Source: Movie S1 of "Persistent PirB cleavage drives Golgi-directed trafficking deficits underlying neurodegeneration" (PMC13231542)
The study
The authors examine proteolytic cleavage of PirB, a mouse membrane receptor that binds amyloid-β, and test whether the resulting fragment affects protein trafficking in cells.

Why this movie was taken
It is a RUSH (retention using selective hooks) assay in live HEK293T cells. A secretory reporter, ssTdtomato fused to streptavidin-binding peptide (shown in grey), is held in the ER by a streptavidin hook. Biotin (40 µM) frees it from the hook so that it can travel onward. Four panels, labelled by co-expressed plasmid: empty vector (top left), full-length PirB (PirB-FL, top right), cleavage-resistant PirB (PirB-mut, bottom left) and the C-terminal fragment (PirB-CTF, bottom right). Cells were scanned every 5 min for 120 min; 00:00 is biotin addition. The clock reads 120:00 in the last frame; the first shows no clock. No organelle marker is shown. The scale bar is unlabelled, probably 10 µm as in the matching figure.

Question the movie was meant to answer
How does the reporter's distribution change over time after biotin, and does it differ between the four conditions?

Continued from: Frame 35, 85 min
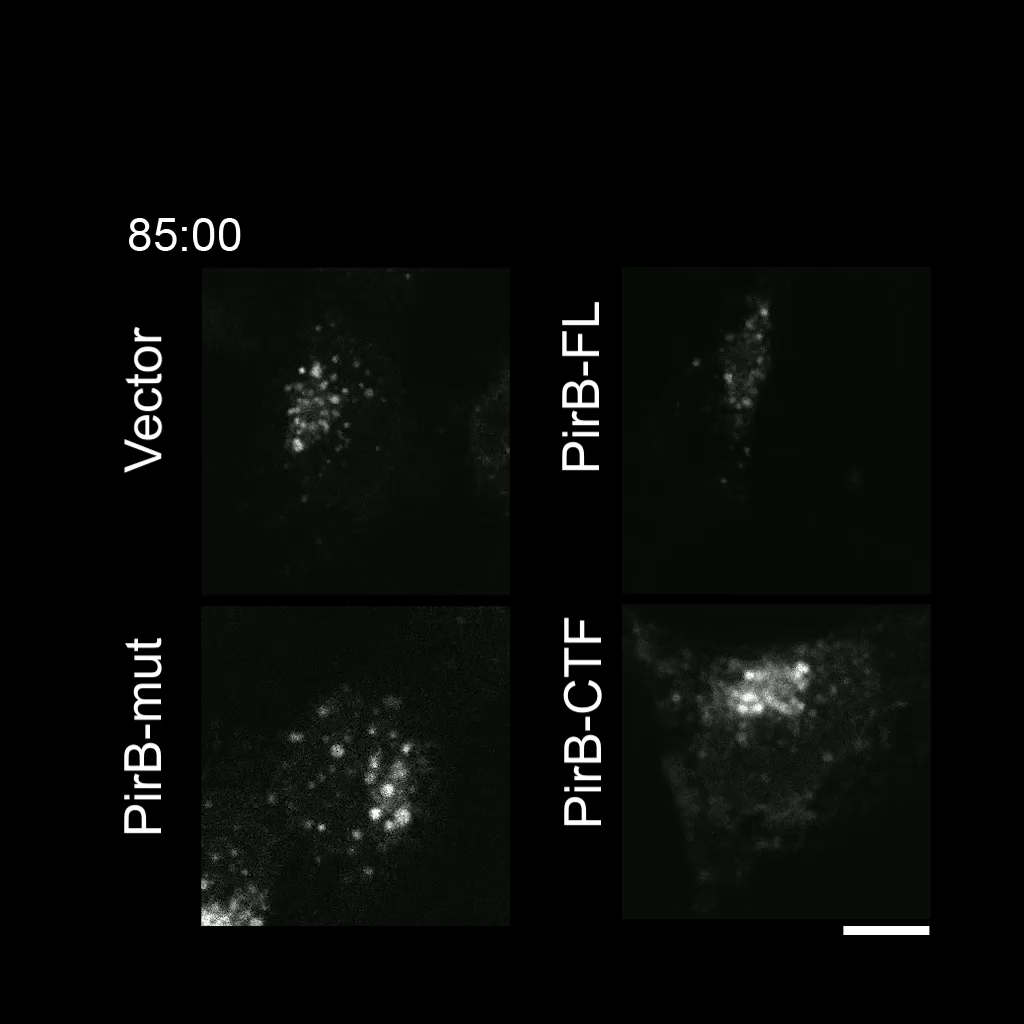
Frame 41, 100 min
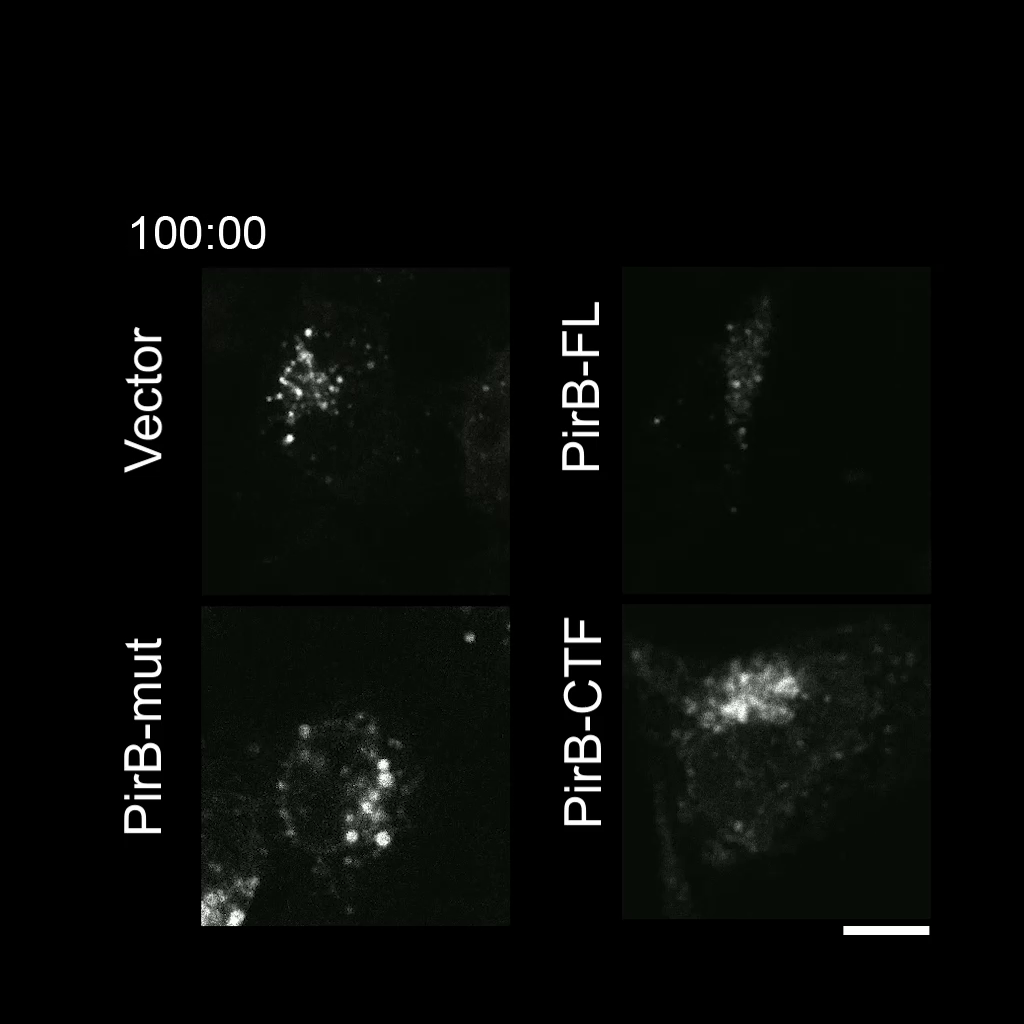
The vector, PirB-FL and PirB-mut cells are now in a slow late phase: bulk export is over and the leftover cargo sits in long-lived compartments. The PirB-mut cell shows this best, because several bright globules beside its nucleus keep recognisable positions from 85 to 95 min, and a comparable group remains at 100. Carriers on their way to the surface would normally turn over faster, so endosomes, lysosomes or persistent Golgi fragments fit better. Both this cell and the vector cell brighten their discrete bodies up to about 95 min with little change in total signal, as expected if leftover cargo keeps concentrating in them; sharper focus may add to this. The PirB-mut puncta now also ring a darker nucleus, probably because the plane cuts nearer mid-nucleus. The PirB-FL cell fades slightly.

The PirB-CTF cell still holds a broad, coherent juxtanuclear cluster. Its peripheral network persists at a nearly constant level, and a faint nuclear outline shows at 90 min, so some cargo probably remains in the ER. Continued late delivery and slow Golgi exit therefore both stay plausible.

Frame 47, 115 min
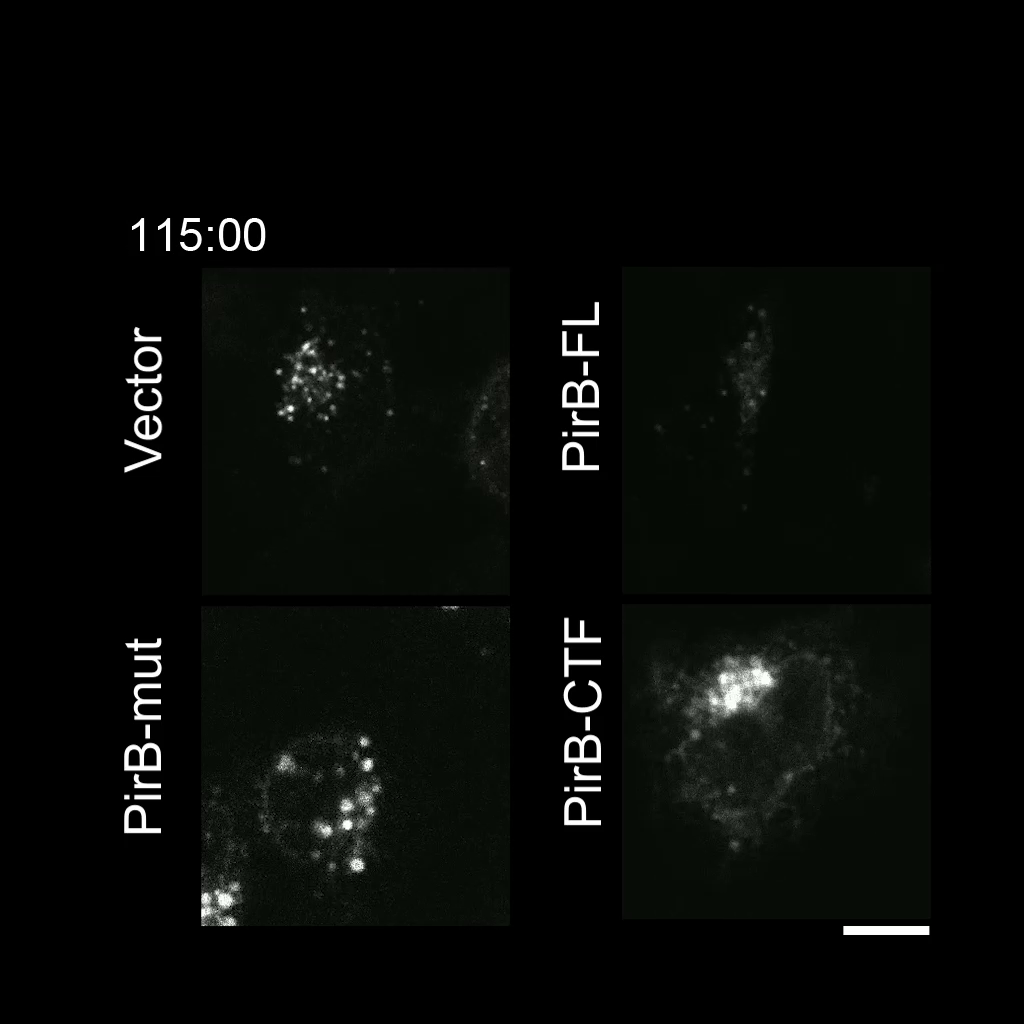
The PirB-CTF cell still has cargo at both ends of the early route almost two hours after biotin, while the other three cells hold mostly leftovers in vesicles. Its nuclear envelope stands out at 110 and 115 min, showing an indented nucleus with the bright cluster lodged in the concavity, the usual place for a Golgi. The abrupt brightening after 105 min comes with a sharper rim and the loss of the cell's thin margins from view, which points to a plane nearer mid-nucleus, or to the cell rounding up, rather than new filling. The ER signal could be cargo released late or newly made reporter, which is unlikely to be hooked while biotin occupies streptavidin; either could keep supplying the Golgi, so slow Golgi exit is not isolated.

The PirB-mut cell and its neighbour separate their remaining cargo into more distinct globules, favouring endosomes or lysosomes over intact Golgi. A faint nuclear outline there shows that residual ER signal is not unique to PirB-CTF. The vector cell keeps its puncta, and the PirB-FL cell dims by about a quarter, perhaps through focus.

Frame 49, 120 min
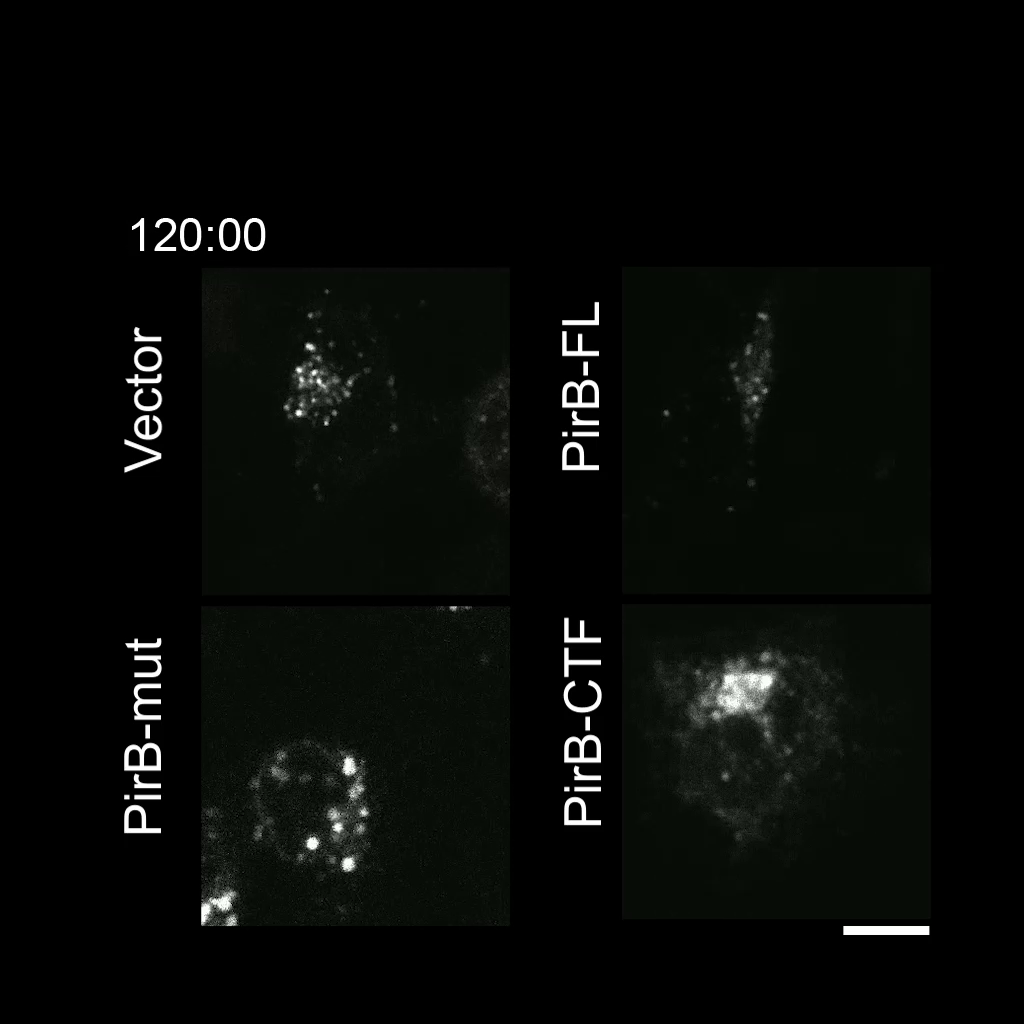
The cells end in the same late state, with no new transport step in this interval. The PirB-mut cell keeps a comparable set of bright globules along one side of its nucleus, somewhat rearranged, and a faint nuclear rim, so its leftover cargo still fits endosomes or lysosomes, with a little reporter in the ER. The vector cell retains its juxtanuclear puncta. The PirB-FL cell shows sharper puncta and returns to its brightness of 85 to 95 min, so the dimming at 115 min was focus rather than further export.

The PirB-CTF cell still holds a dense juxtanuclear cluster and a cytoplasmic haze; its nuclear rim blurs again, as a focal shift would explain. Across the movie, this cell gathered cargo later and kept it in the probable Golgi longer than the others. That is consistent with the fragment slowing ER-to-Golgi delivery, Golgi exit or both, but essentially one cell per condition, unequal starting loads and no organelle marker leave the cause and the delayed step unproven.

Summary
These HEK293T cells export one synchronized cohort of secretory cargo. The ER hook holds ssTdtomato-SBP until biotin displaces its binding peptide; COPII carriers should then take it to the Golgi. At 0 to 5 min, reporter mostly fills the ER and outlines nuclear envelopes in all four conditions. By 15 to 25 min, the vector, PirB-FL and PirB-mut cells concentrate it beside the nucleus, probably in the Golgi, while the PirB-CTF cell shows scattered puncta and a labelled ER. From about 35 to 40 min, the PirB-FL and vector clusters fade and break into puncta, probably as post-Golgi carriers leave. The PirB-mut body shrinks by 55 min and becomes globules by 70 to 85 min. The PirB-CTF cell gathers its puncta by 40 min and keeps a juxtanuclear cluster to 120 min. After about 70 min the vector and PirB-mut cells concentrate leftovers in bright, long-lived puncta, probably including endosomes or lysosomes. Fusion with the surface is not resolved, so dimming fits secretion without proving it.

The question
The movie answers partly. Redistribution over time is clear: ER (0 min), probable Golgi (25 min), then dispersal and dimming (55 to 120 min) in the vector, PirB-FL and PirB-mut cells. The PirB-CTF cell differs visibly, with delayed gathering (15 and 25 min) and a persistent cluster (100 and 120 min). This fits slower ER-to-Golgi delivery, slower Golgi exit or both, without a complete ER-exit block. PirB-FL most resembles vector; PirB-mut also gathers on time, but saturation hides its amounts and its dispersal looks later. Another PirB-CTF cell, in the paper's Movie S3, repeats the pattern: it concentrates cargo more slowly than its vector control and keeps a compact juxtanuclear body to 120 min, although it does not start brighter. That weakens heavy cargo load as the explanation. The cause remains unproven, because there is essentially one cell per condition, focus drifts and no organelle marker is present.

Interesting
First, the PirB-CTF cluster keeps gaining on the periphery until the end, even though both flicker with focus. Golgi exit may therefore be slow as well as delivery. In Movie S3, a PirB-CTF cell co-expressing a GAT domain gathers cargo sooner and loosens its body into some puncta, hinting at partial rescue in one or two cells. GAT domains of GGA adaptors bind ARF1 at the trans-Golgi (PMC6637153), so ARF1-dependent transport is a candidate. Co-imaging ERGIC-53, GM130 and TGN46 would locate the delay.

Second, the PirB-CTF cell's peripheral signal stops falling after about 45 to 55 min, and its nuclear envelope is clear again at 110 to 115 min. A sharper plane explains the rim's return, but an ER pool does persist, moderately surely. It could be slow-exiting or newly made cargo. Cycloheximide added with biotin, plus z-stacks, would separate them.

Third, leftover cargo sits in larger globules in the PirB-mut cell (about 0.9 µm across if the bar is 10 µm) than in vector or PirB-FL (about 0.5 to 0.6 µm) at 100 to 120 min, though saturation widens the brightest. It could mean enlarged endolysosomes, Golgi fragments or aggregated reporter. Similar globules appear in a cell of Movie S3's PirB-CTF plus GAT panel, so they may not be specific to PirB-mut. LAMP1, Rab7 and TGN46 co-imaging in many expression-matched cells would test this.

